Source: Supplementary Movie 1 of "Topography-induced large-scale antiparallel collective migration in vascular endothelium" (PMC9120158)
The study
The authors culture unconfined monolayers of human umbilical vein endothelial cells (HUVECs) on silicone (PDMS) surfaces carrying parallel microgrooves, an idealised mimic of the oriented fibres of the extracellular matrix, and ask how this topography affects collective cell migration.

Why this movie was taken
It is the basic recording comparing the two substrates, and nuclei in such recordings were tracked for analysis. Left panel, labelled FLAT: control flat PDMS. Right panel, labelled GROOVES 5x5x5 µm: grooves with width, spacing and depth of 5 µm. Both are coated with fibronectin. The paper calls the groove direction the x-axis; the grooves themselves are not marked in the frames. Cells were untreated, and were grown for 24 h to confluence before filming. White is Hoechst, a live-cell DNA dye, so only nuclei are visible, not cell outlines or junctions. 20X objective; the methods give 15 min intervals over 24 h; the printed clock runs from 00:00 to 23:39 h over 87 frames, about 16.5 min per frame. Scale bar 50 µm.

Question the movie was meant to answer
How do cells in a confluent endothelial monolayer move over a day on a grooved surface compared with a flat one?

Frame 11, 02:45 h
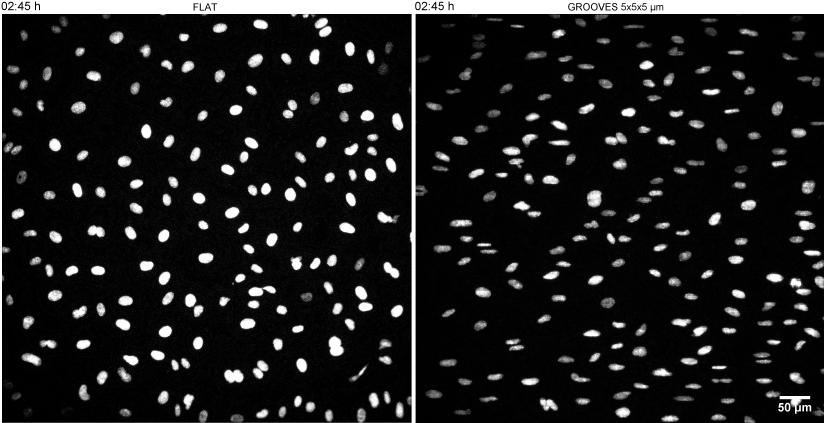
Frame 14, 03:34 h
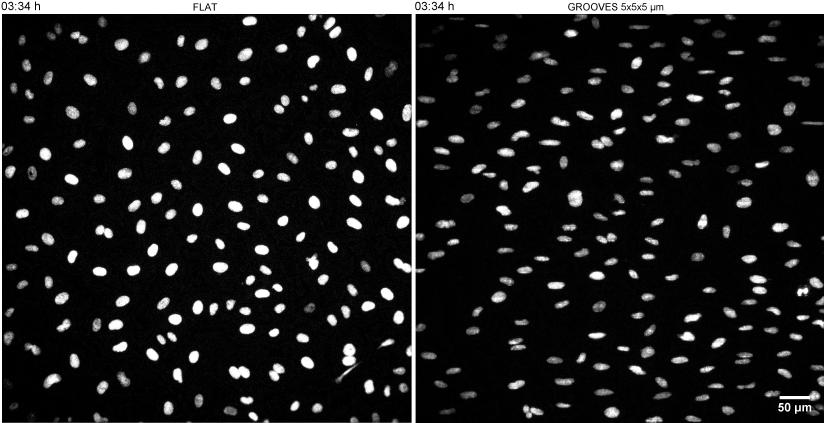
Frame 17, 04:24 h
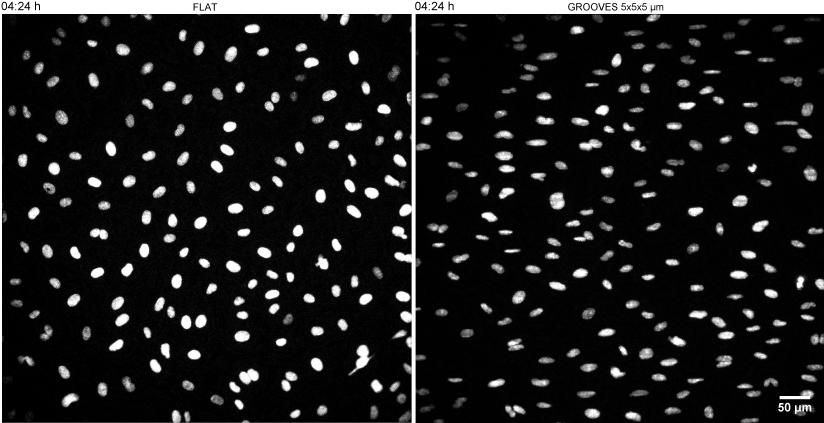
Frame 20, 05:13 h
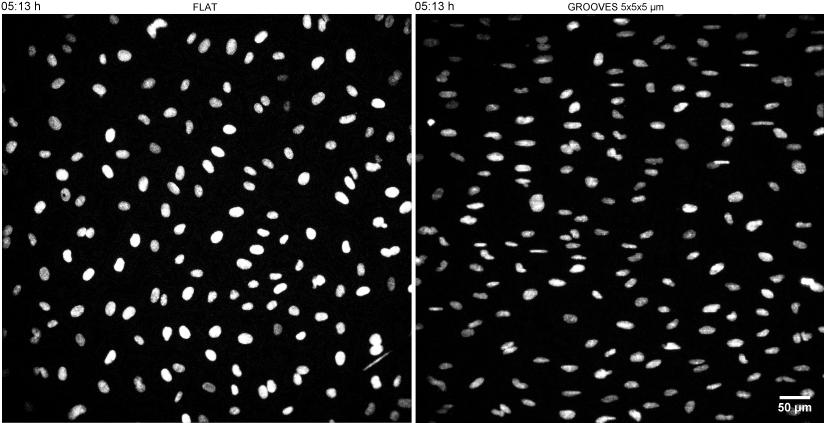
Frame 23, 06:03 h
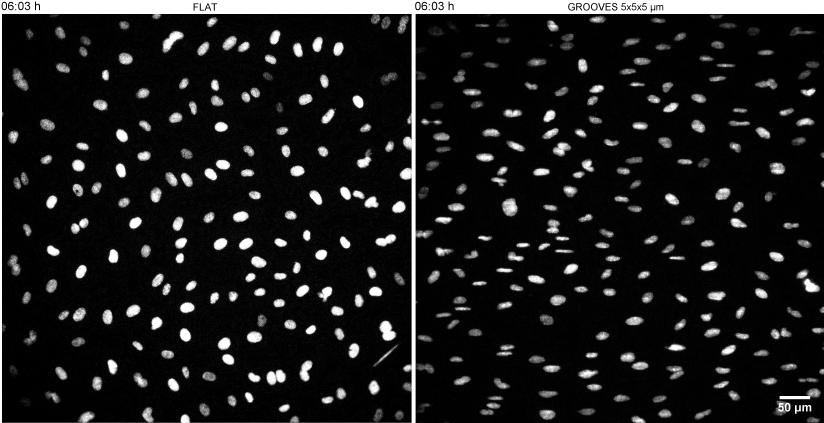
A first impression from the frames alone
Opposing migration lanes outlast the cells that pass through them. Seen in frames: cells on grooves travel both ways along one axis and sort into bands about 100-200 µm wide (notes 3, 8, 12, 17). The pattern is sharpest near 17:03, when position across the grooves explains up to half of the variation in axial movement. The boundaries stay roughly in place for hours while individual cells cross or leave the field. A symmetric groove supplies no heading, and a lane is many groove periods wide, so the width must come from elsewhere. Inference: neighbour coupling through junctions probably sets the heading and the lane width, giving the sheet a memory that no single cell holds. The background does not explain what sets the lane width or pins the boundaries.

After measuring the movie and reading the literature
Stable opposing lanes of cells on grooves
On a grooved surface a sheet of blood-vessel cells sorts itself into side-by-side lanes moving in opposite directions that stay in place for many hours; this is real but is the paper's own headline result, and in this field most cells stay in their lane, so the claim that lanes outlive the cells is not supported.

The test that the reader's title most needs came out against it. Opposing lanes are real, but in this field they do not outlast most of their cells. Of 200 cells followed from 4.9 h, 43 were seen to leave the field and 14 to leave their lane; allowing for lost tracks, about 59% are still in the field after 14.8 h and about 90% still in lane. Tracks are broken, so these are estimates.

Endothelial cells on grooves are given an axis but no direction. Motion is strongly axial there and equal in both directions on flat. A shuffle test alone would mislead: position across the field explains axial velocity above chance in 81 of 82 groove frames but also in 82 of 82 flat frames, because flat cells move in local patches. What separates the panels is length and duration. On grooves 256 of 389 cells share the heading of other cells in the same row, over 200 µm away and 9.9 h earlier; on flat it is 114 of 236, which is chance. The lane profile still resembles itself after 12 h on grooves but not on flat. From 9 h, two of three main edges stay within 40 µm in 52 of 52 frames; the third is lost late. Lanes are about 170-210 µm wide. The sorting peaks at 14-15.5 h rather than 17:03.

Replication is narrower than it looks. Movie 2's grooves panel is this same field turned by 180°. Movie 3 is independent: stable lanes at high density, partly at low, not at medium, one field each.

The cause is untested in the movie, which shows only nuclei. Contact-dependent sorting is best supported, through the paper's EDTA experiment. Single-cell persistence may add stability, though the authors put direction changes at 1-2 h. Pinning by the substrate is unlikely but not excluded for edge position; lanes also form on gelatin.

The source paper already reports the opposing streams, widths, near-constant positions, time correlation, density and contact dependence, effect of groove dimensions and a model. The reader's proposed checks are largely published there. What remains is what fixes an edge in place and whether it survives full replacement of its cells; neither can be settled here. Novelty is essentially nil.

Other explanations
(a) Memory carried by individual cells that stay in their lane. For: about 90% estimated still in lane after 12 h; same-cell correlation. Against: does not align distant cells; the Supplementary Note says cells typically change direction over 1-2 h, and Movie 4's cell reverses. As sole cause 7%; as contributor to lane stability 45%.
(b) Hidden substrate or coating differences pin the edges. For: edges run along the grooves and barely move. Against: paper shows an even coating, lanes on gelatin and under flow on flat, and weakening by EDTA. Not excluded for edge position; 5-10%.
(c) Drift or tracking artefact. Against: opposing motion at the same time and r = 0.86-0.90 with the authors' field. <1%.
(d) Edges look pinned because the sheet slows. For: speed halves late. Against: two edges already hold while motion is fast. Partial contributor, about 30%.

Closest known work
Nearest: PMC9120158 (source, opened): same movie, lanes, width, stability, contact dependence, model. Left as new: only a residence estimate (most cells stay in field and lane), which weakens the reader's claim, and the note on Movie 2's rotation.
PMC11923911 (opened at passages on streams and migration): same group, HUVEC nuclei on microgrooves; nuclear caging and single-cell speed; no lane measurement in passages seen.
PMC5493750 (not opened, abstract seen): lanes in model active liquids of oppositely moving bodies; headings are assigned there.
PMC10372565 (not opened, abstract seen): fibroblasts on micron ridges with topological defects; no antiparallel lanes in the abstract.
PMC11576538 (not opened, abstract seen): theory of spontaneous flow in confined active nematic films.
The source cites lanes in aligned microtubules, simulated nematics and, transiently, epithelial cells on aligned collagen; not opened.

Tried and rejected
Movie 2 as replicate: same field rotated 180°; unrotated it gave a misleading r near 0.7. Shuffle test: flat passes too, 82 of 82 frames, so not used as evidence for lanes. Crossing test: 37 events, velocity along origin-lane heading -5.3 before and -12.7 µm/h after, 19% true reversals; inconclusive. Reversal rate of one per 21 h: rejected, the tracker favours straight links and smoothing hides reversals; it conflicts with the paper's 1-2 h. Residence from mean lane flow (28% out in 15 h): replaced by the tracked-cell estimate, about 41% out in 14.8 h. Left and right halves: two lower edges appear in both at most times, with extra brief edges on the right.

